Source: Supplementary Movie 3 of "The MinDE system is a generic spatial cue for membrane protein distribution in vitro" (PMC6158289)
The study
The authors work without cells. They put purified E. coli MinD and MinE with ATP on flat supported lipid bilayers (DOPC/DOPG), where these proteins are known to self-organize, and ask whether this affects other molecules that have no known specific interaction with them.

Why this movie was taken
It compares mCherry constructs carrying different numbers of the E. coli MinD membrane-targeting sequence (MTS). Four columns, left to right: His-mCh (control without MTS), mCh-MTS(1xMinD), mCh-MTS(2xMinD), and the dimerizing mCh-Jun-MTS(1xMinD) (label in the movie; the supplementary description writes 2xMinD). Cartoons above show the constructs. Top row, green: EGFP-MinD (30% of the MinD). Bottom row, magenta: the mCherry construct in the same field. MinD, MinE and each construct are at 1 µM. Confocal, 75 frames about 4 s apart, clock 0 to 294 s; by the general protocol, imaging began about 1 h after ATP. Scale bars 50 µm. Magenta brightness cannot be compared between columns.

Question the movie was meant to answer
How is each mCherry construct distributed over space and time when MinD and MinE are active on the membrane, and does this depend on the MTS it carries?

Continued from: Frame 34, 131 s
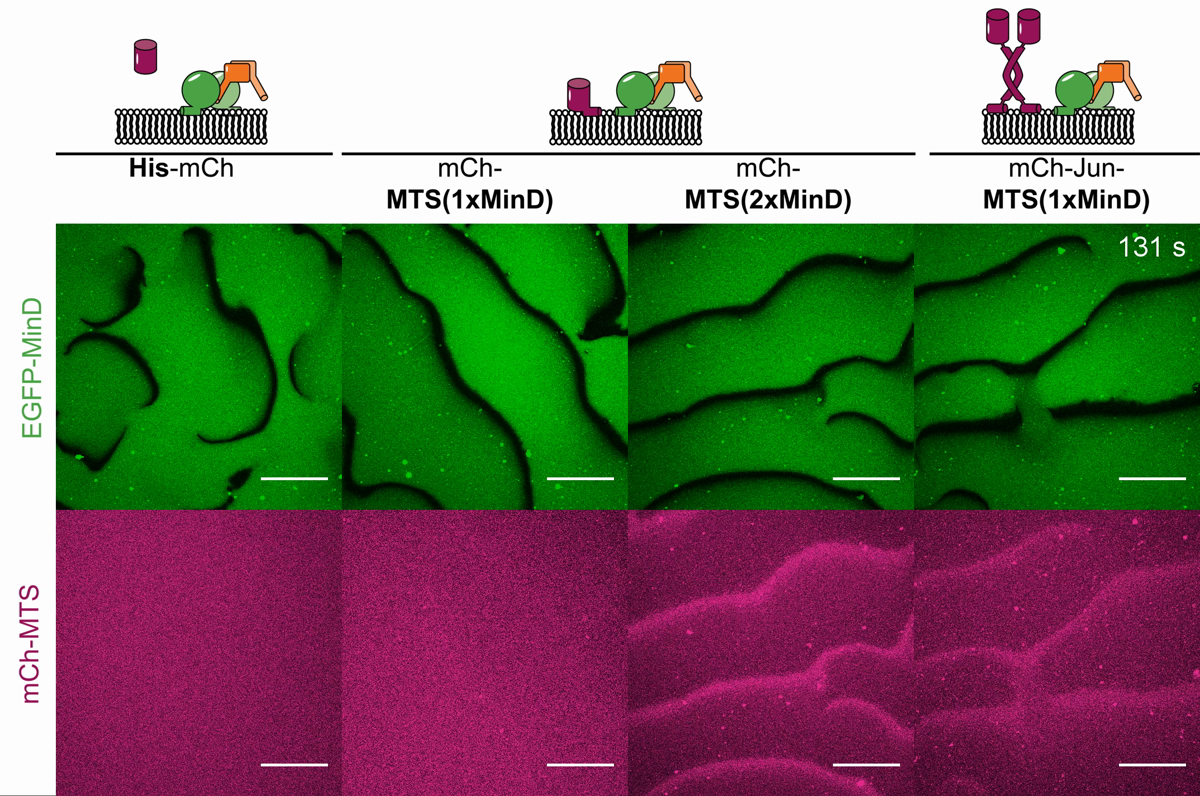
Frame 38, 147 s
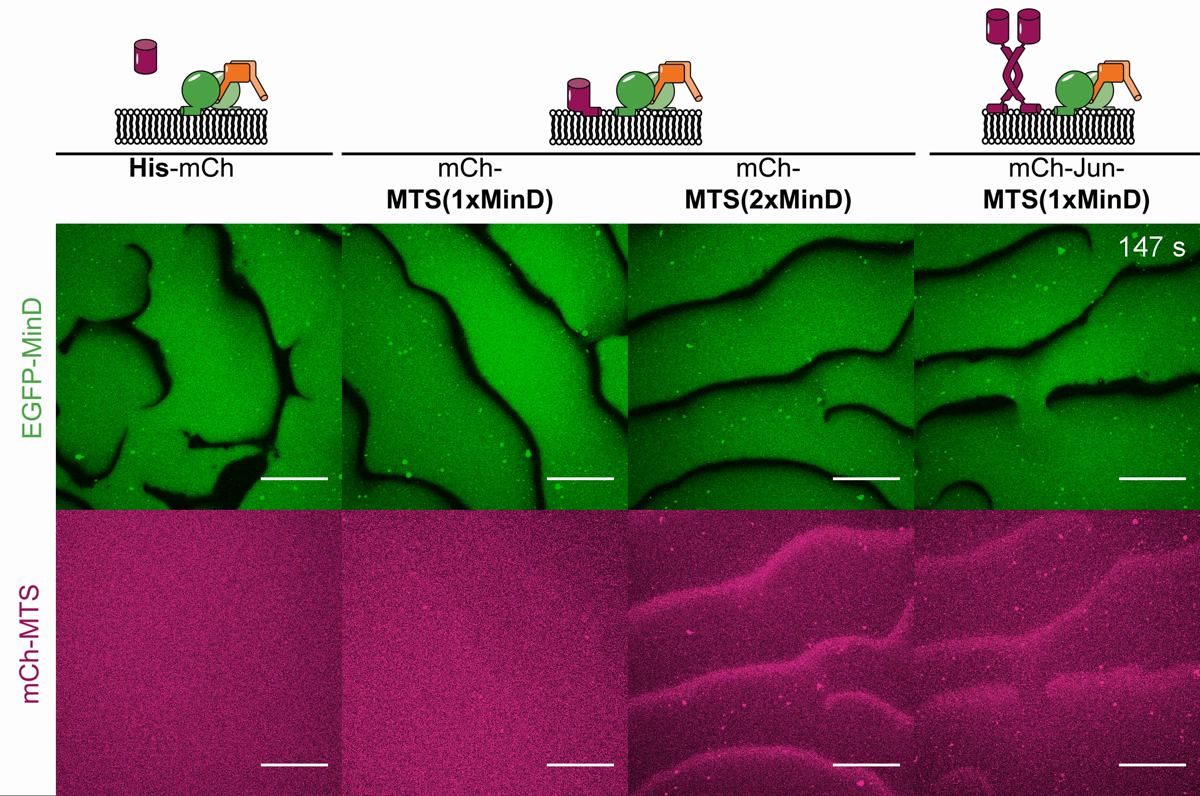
Release fronts are now colliding head-on and merging rather than passing through each other. In the His-mCh field, the main trough and the arc facing it close in from both sides. MinE-stimulated release removes the last MinD between them by 143 s, leaving a junction with cusped arms. The membrane behind each front has probably been reloaded too recently to support another release. The lower opening meanwhile grows into a clearing tens of micrometres long, with small MinD-free spots nearby. In the 1xMTS field, an advancing trough reaches the old clearing by about 139 s, as MinD rebinding narrows that clearing. His-mCh marks none of this, while the single-helix construct stays about 3% higher in its MinD-free areas.

In the Jun field, MinD continues refilling the old junction, and the lower trough now has two free ends facing a MinD-covered gap. The dimer residue there fades, so its lower band splits at the same gap: bystander loss completes as MinD recovers. The two-helix bands keep following their troughs, including the detached lower arm, whose free end stays nearly fixed.

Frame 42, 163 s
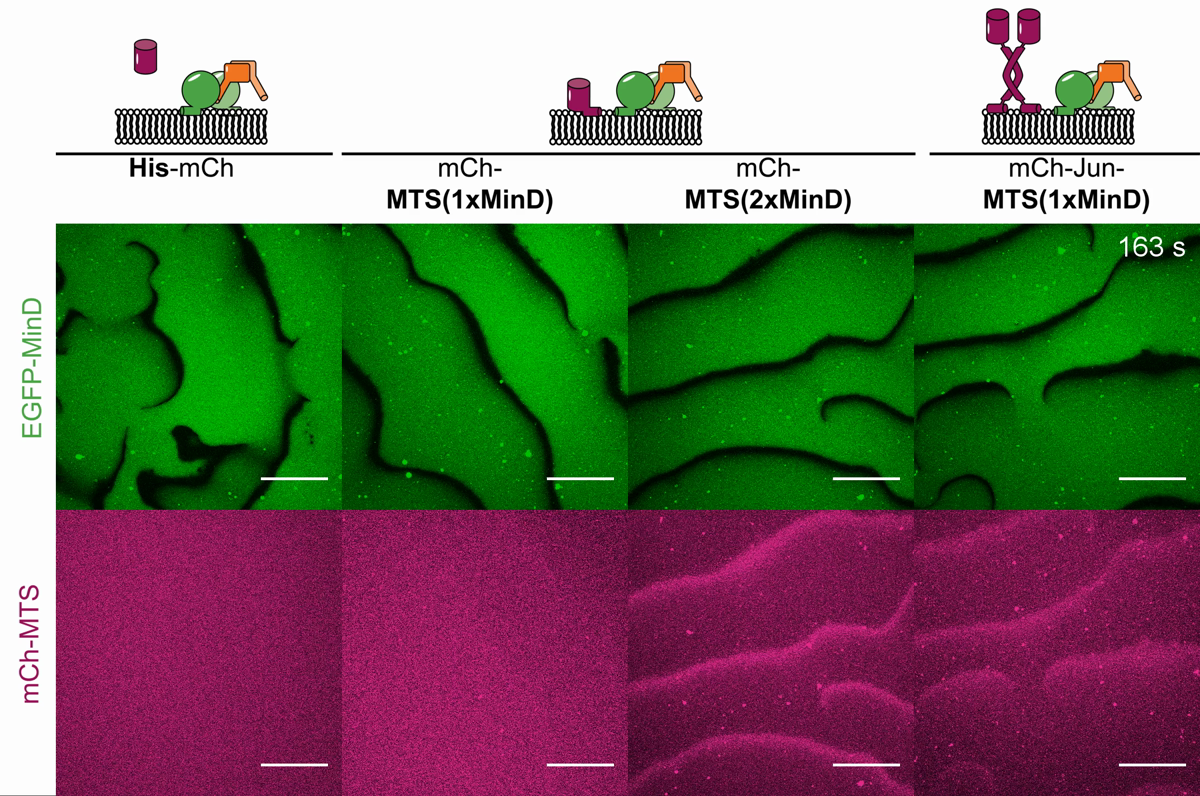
MinD rebinding now finishes off the fronts that collided. In the His-mCh field, the fused segment grows hazy from about 155 s and is MinD-covered by 163 s, leaving separate upper and lower arms whose ends face each other. The colliding stretches have annihilated, which supports recently reloaded membrane behind each front being unable to release MinD again at once. The 1xMTS collision resolves the same way: MinD closes the junction by about 155 s, leaving two free ends.

MinD also refills the interior of the large lower His-mCh clearing, turning it into a curved, branching trough, while new MinD-free spots open beside the right arm at 163 s. His-mCh marks none of this. The single-helix construct keeps a faint edge along its troughs, including the upper one; this excess of about 3% recurs wherever the troughs move, so it is not noise or shading.

In the Jun field, the facing ends curl while the gap stays MinD-covered, again like spiral tips. The dimer bands curve with them and remain absent from the gap. The two-helix bands keep advancing with their troughs.

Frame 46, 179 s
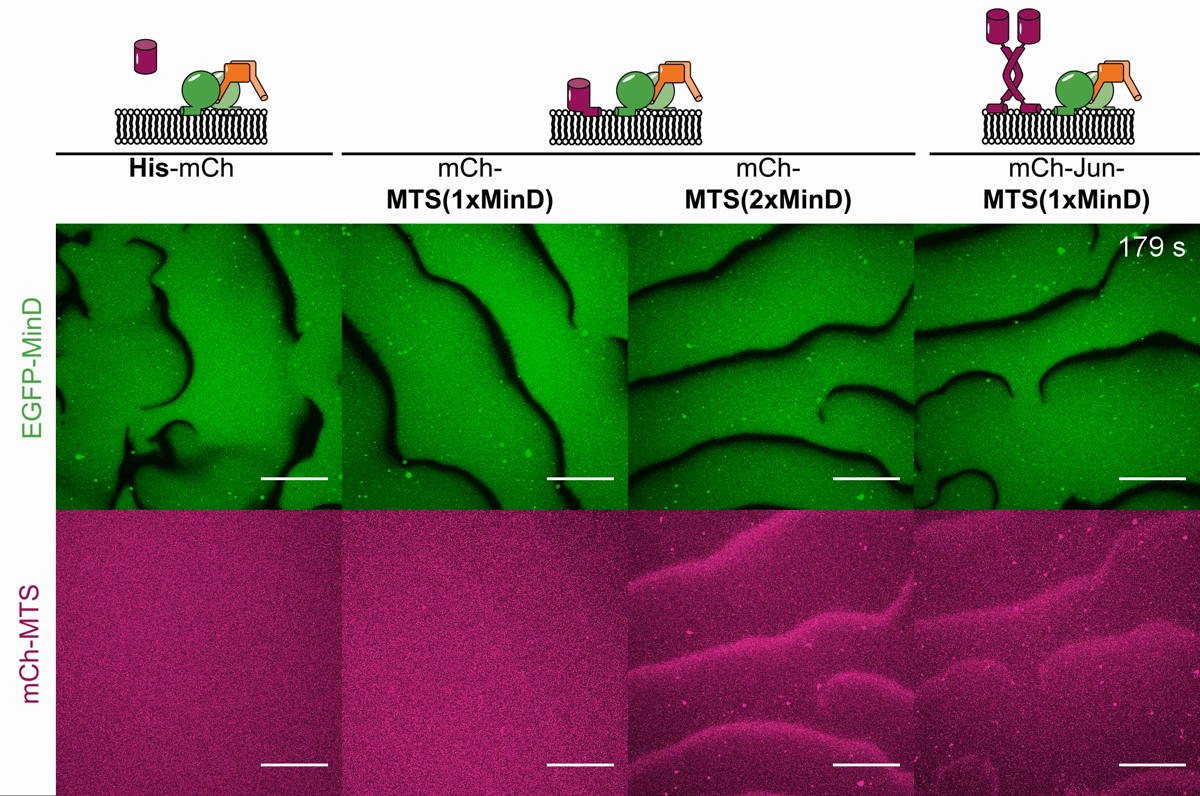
MinE-stimulated release again gets ahead of a front by opening scattered patches that coalesce. In the His-mCh field, the spots beside the lower right arm multiply by 167 s, begin joining the arm by 171 s, and form one solid clearing about 20 µm wide by 175-179 s. The lower trough and the arm to its left also come to share a junction by 179 s. MinD recovers differently: along the right-hand branch of the lower trough it returns as a spreading haze with no sharp edge. Release is thus locally abrupt, probably because MinE acts cooperatively, while refilling looks like gradual rebinding from solution across a broad area. His-mCh shows neither process.

In the Jun field, the facing ends curl tighter but barely move as their arms advance, and the small lower arch curls toward a loop, with the dimer faintly outlining it. The two-helix bands keep following their troughs, but MinD starts to rebind across the hook just behind its tip from about 175 s. The 1xMTS waves advance with the same faint mCherry excess, which supports the edge seen at 163 s.

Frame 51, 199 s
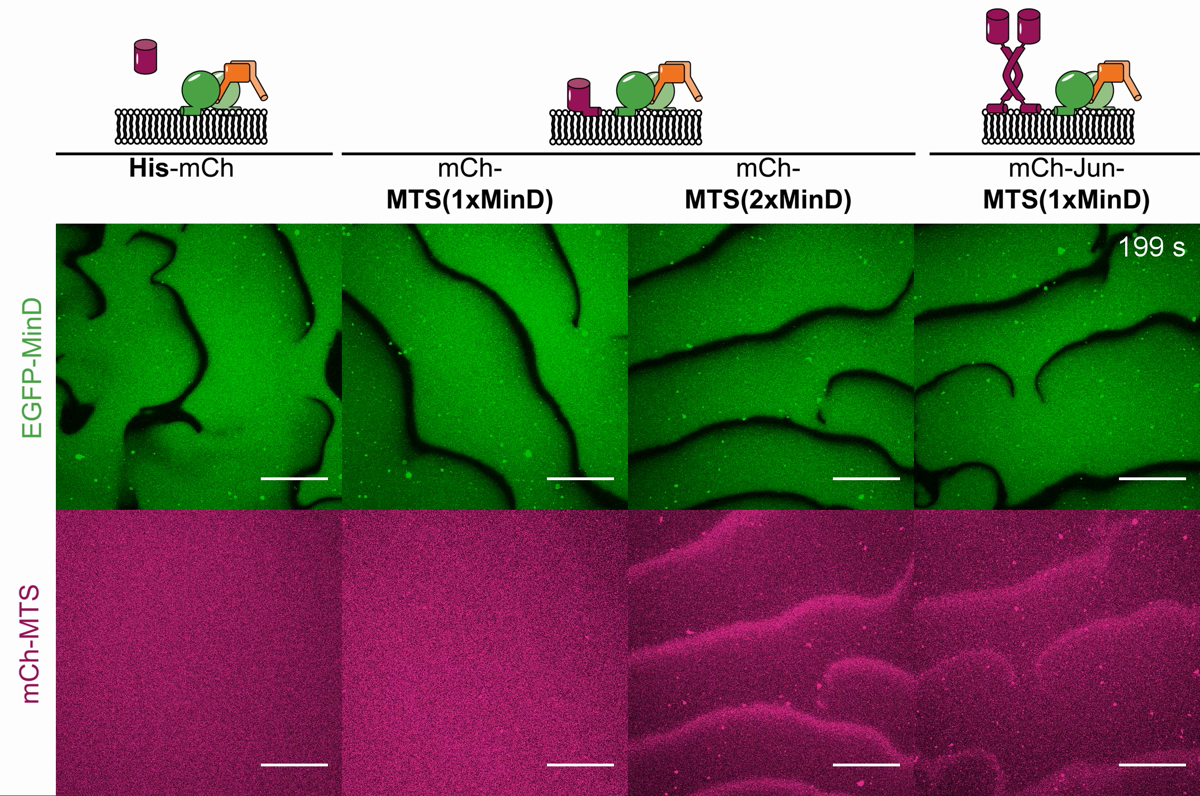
MinD recovery now reshapes the large right-hand clearing in the His-mCh field. From about 183-187 s MinD returns as a haze from the side facing the main trough, while the opposite, sharp edge keeps releasing MinD. By 195-199 s only a thin, curved trough remains. So MinD repopulates most of this 20 µm patch within about 20 s, turning it into a front, as the earlier edge opening did. The right-hand branch of the lower trough has also almost filled. Release meanwhile joins the main trough's lower end to the lower hook by about 195 s, and new clearings grow at both field edges. His-mCh marks none of this, and the single-helix construct shows only its faint trough excess.

In the Jun field, the upper trough meets a short one from the field edge, and the dimer reaches this junction only faintly. The facing ends stay put as their arms rise. In the two-helix field, MinD rebinding cuts the hook from its tip, which remains as a small isolated MinD-free spot holding a faint patch of bystander. The lower trough advances toward this spot, not yet touching it at 199 s, and its bystander band comes with it.

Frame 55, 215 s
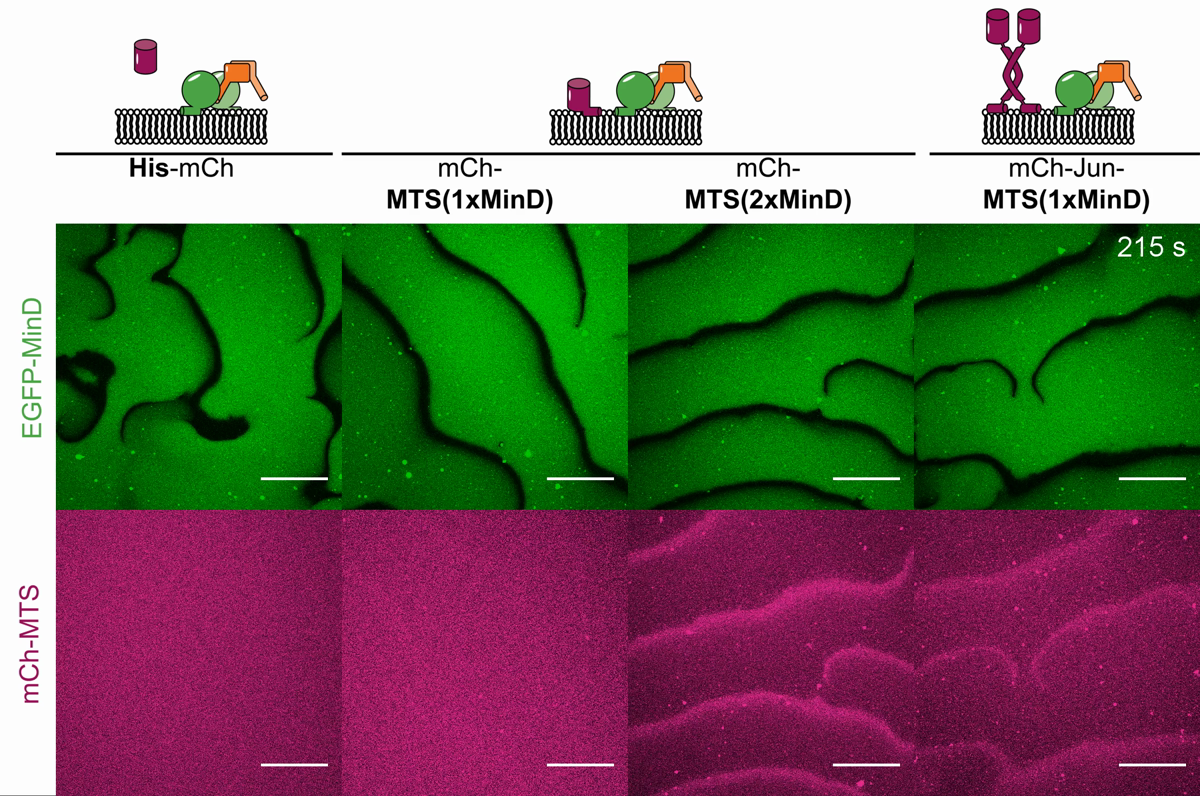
MinE-stimulated release brings the two-helix field's lower trough up to the spot left from the hook's tip. The trough absorbs it by about 203 s, and the spot becomes a spike on the advancing edge by 207 s that flattens again by 215 s. The hook's arm does not join: MinD still covers the gap between it and the trough, several micrometres wide. The two-helix enrichment follows the spike and the arm but does not bridge this gap, where only small fixed bright specks sit. In the Jun field, a front entering from below meets the small arch to form one continuous trough. The dimer outlines it faintly, and the facing ends above hardly move.

In the His-mCh field, MinD left a faint streak of thinned coverage ahead of the main trough's lower end. Release extends along it by 203-207 s and widens it into a club-shaped clearing by 215 s, so this membrane was probably already close to its release threshold. MinD refills the right-edge clearing into a curved front that joins the lower arm by about 211 s, while left-edge clearings coalesce around a MinD patch. His-mCh marks none of this, and the single-helix construct shows only its faint trough excess.

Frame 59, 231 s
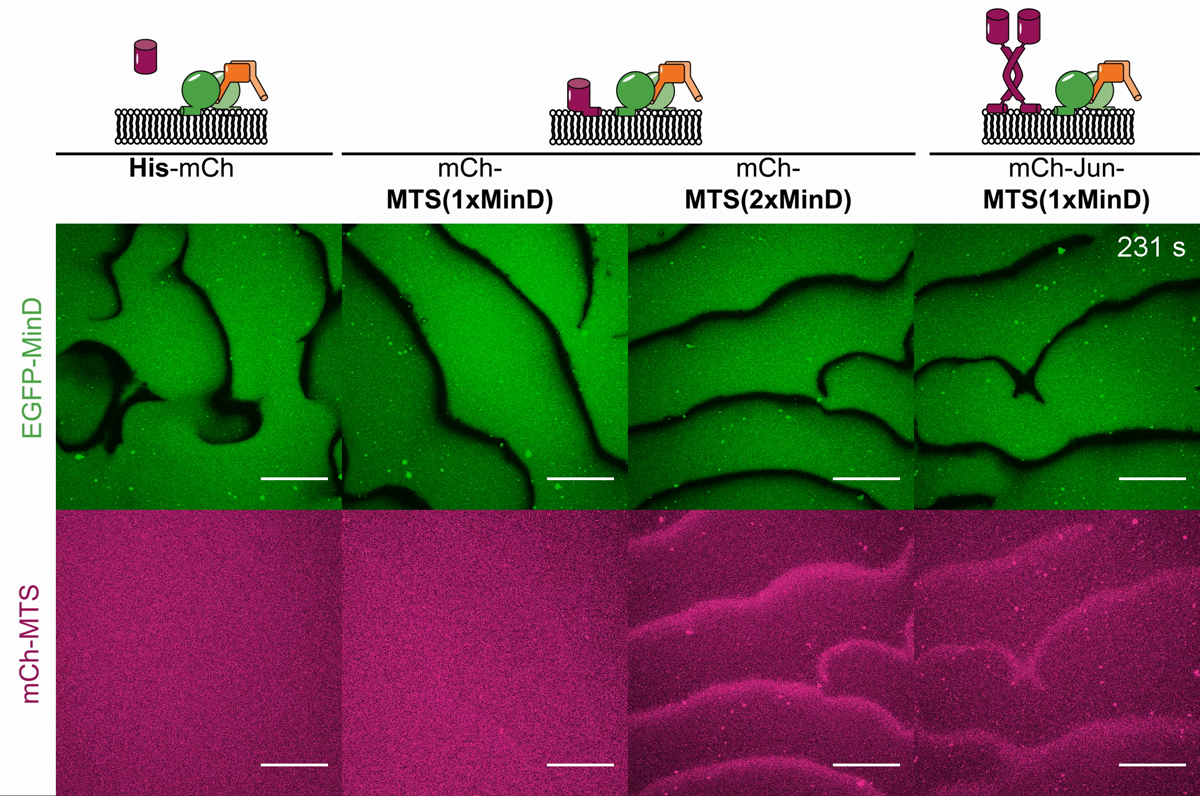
MinE-stimulated release now joins the Jun field's two facing spiral tips to each other. They had stayed apart since about 147 s while their arms rose. MinD between them narrows by 223 s and is gone by about 227 s, leaving an X-shaped junction with short stubs below it at 231 s. The dimer's enrichment takes on the same branched shape within about one frame, although no advancing front swept in from elsewhere. Fusion may reflect slow drift of the tips toward each other.

In the His-mCh field, MinD refills the club-shaped clearing from its interior by 231 s, leaving a hooked rim, and rebinding cuts its link to the lower hook. Release meanwhile connects that hook with the left-edge clearing, and the two right-hand fronts join. In the 1xMTS field, spots at the lower edge coalesce into an arched front by 231 s. His-mCh marks none of these changes, and the single-helix construct stays only faintly enriched in its troughs. In the two-helix field, the hooked arm meets a trough at the field edge, and the bystander follows; at its other end, MinD between the arm and the lower trough has shrunk to a narrow bridge.

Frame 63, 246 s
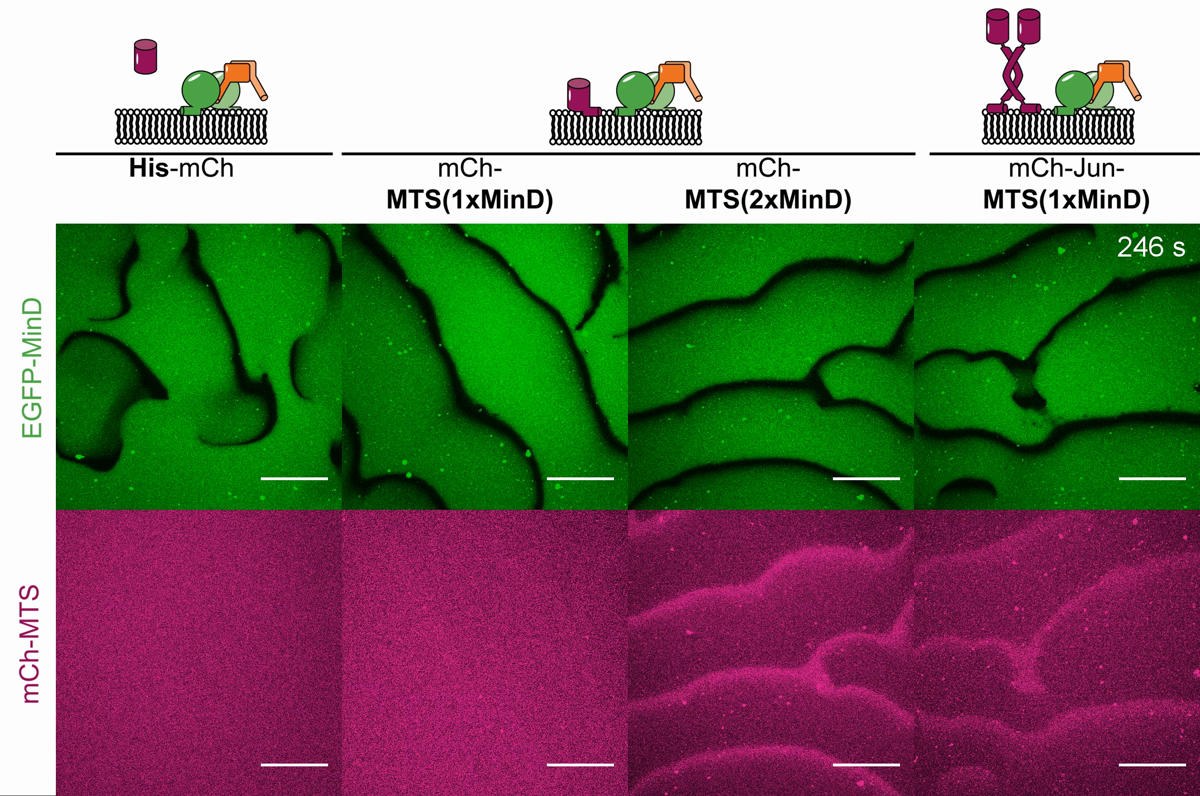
MinE-stimulated release and MinD rebinding now occur side by side at the Jun field's new junction. MinD is lost between the two stubs by about 239 s, making one solid clearing that lengthens toward the trough below. From 243 s MinD returns as a haze at its centre while the lower end stays clear. By 246 s MinD-free spots open in the band between this end and the trough, so release is probably near threshold there and may join them. The dimer fills the lengthened clearing and still marks its centre under the sparse MinD, consistent with graded exclusion. It also faintly outlines a new arch-shaped clearing at the lower edge.

In the two-helix field, the hook fuses with the lower trough again, about 150 s after their first fusion at 83 s. The last MinD between them goes at about 235-239 s, a solid junction forms by 243 s, and the bystander brightens across it.

In the His-mCh field, MinD rebinding breaks the right-hand front into separate arcs and isolates the left-edge clearing. A 1xMTS front turns ragged. His-mCh shows no matching pattern; the single-helix construct shows only its faint trough excess.

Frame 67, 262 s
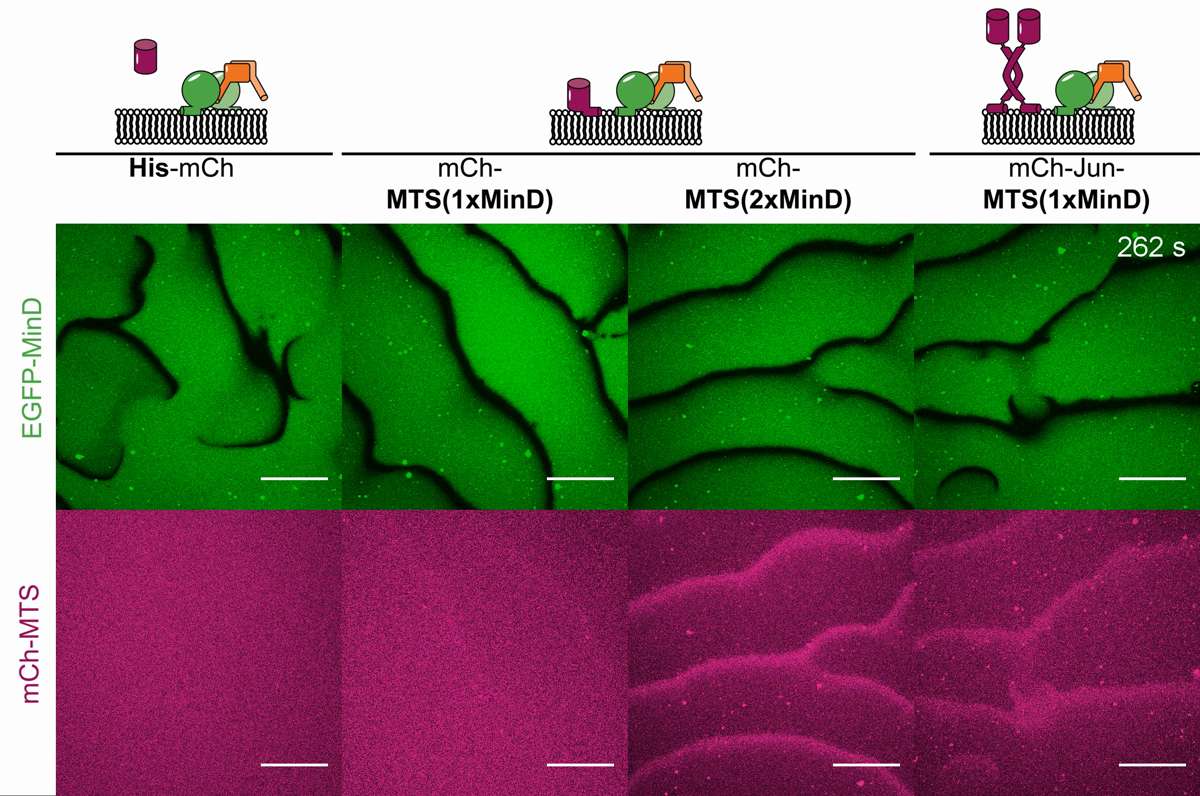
MinE-stimulated release has now joined the Jun field's clearing to the trough below it, as the MinD-free spots at 246 s suggested. The spots coalesce by about 254 s, and the link is solid by 258 s. Meanwhile MinD refills the clearing from its centre, cutting the upper front from the lower and leaving a crescent-shaped rim by 262 s. The dimer brightens at the new lower junction while a faint residue persists where MinD is returning, again a graded loss.

In the two-helix field, MinD rebinds across the root of the lower arm, giving it a free end by 262 s. This repeats the partner exchange seen at 107 s, so the hook appears to go through recurring fusion and separation, some 150 s apart. The bystander fades at the break and stays on both arms.

In the His-mCh field, the main trough, sprouting MinD-free spots, fuses with the facing arc by 262 s, and two left-hand fronts also join. Two 1xMTS fronts meet by about 250 s. His-mCh shows no response, while the single-helix construct keeps a faint but consistent excess, under 3%, along its troughs.

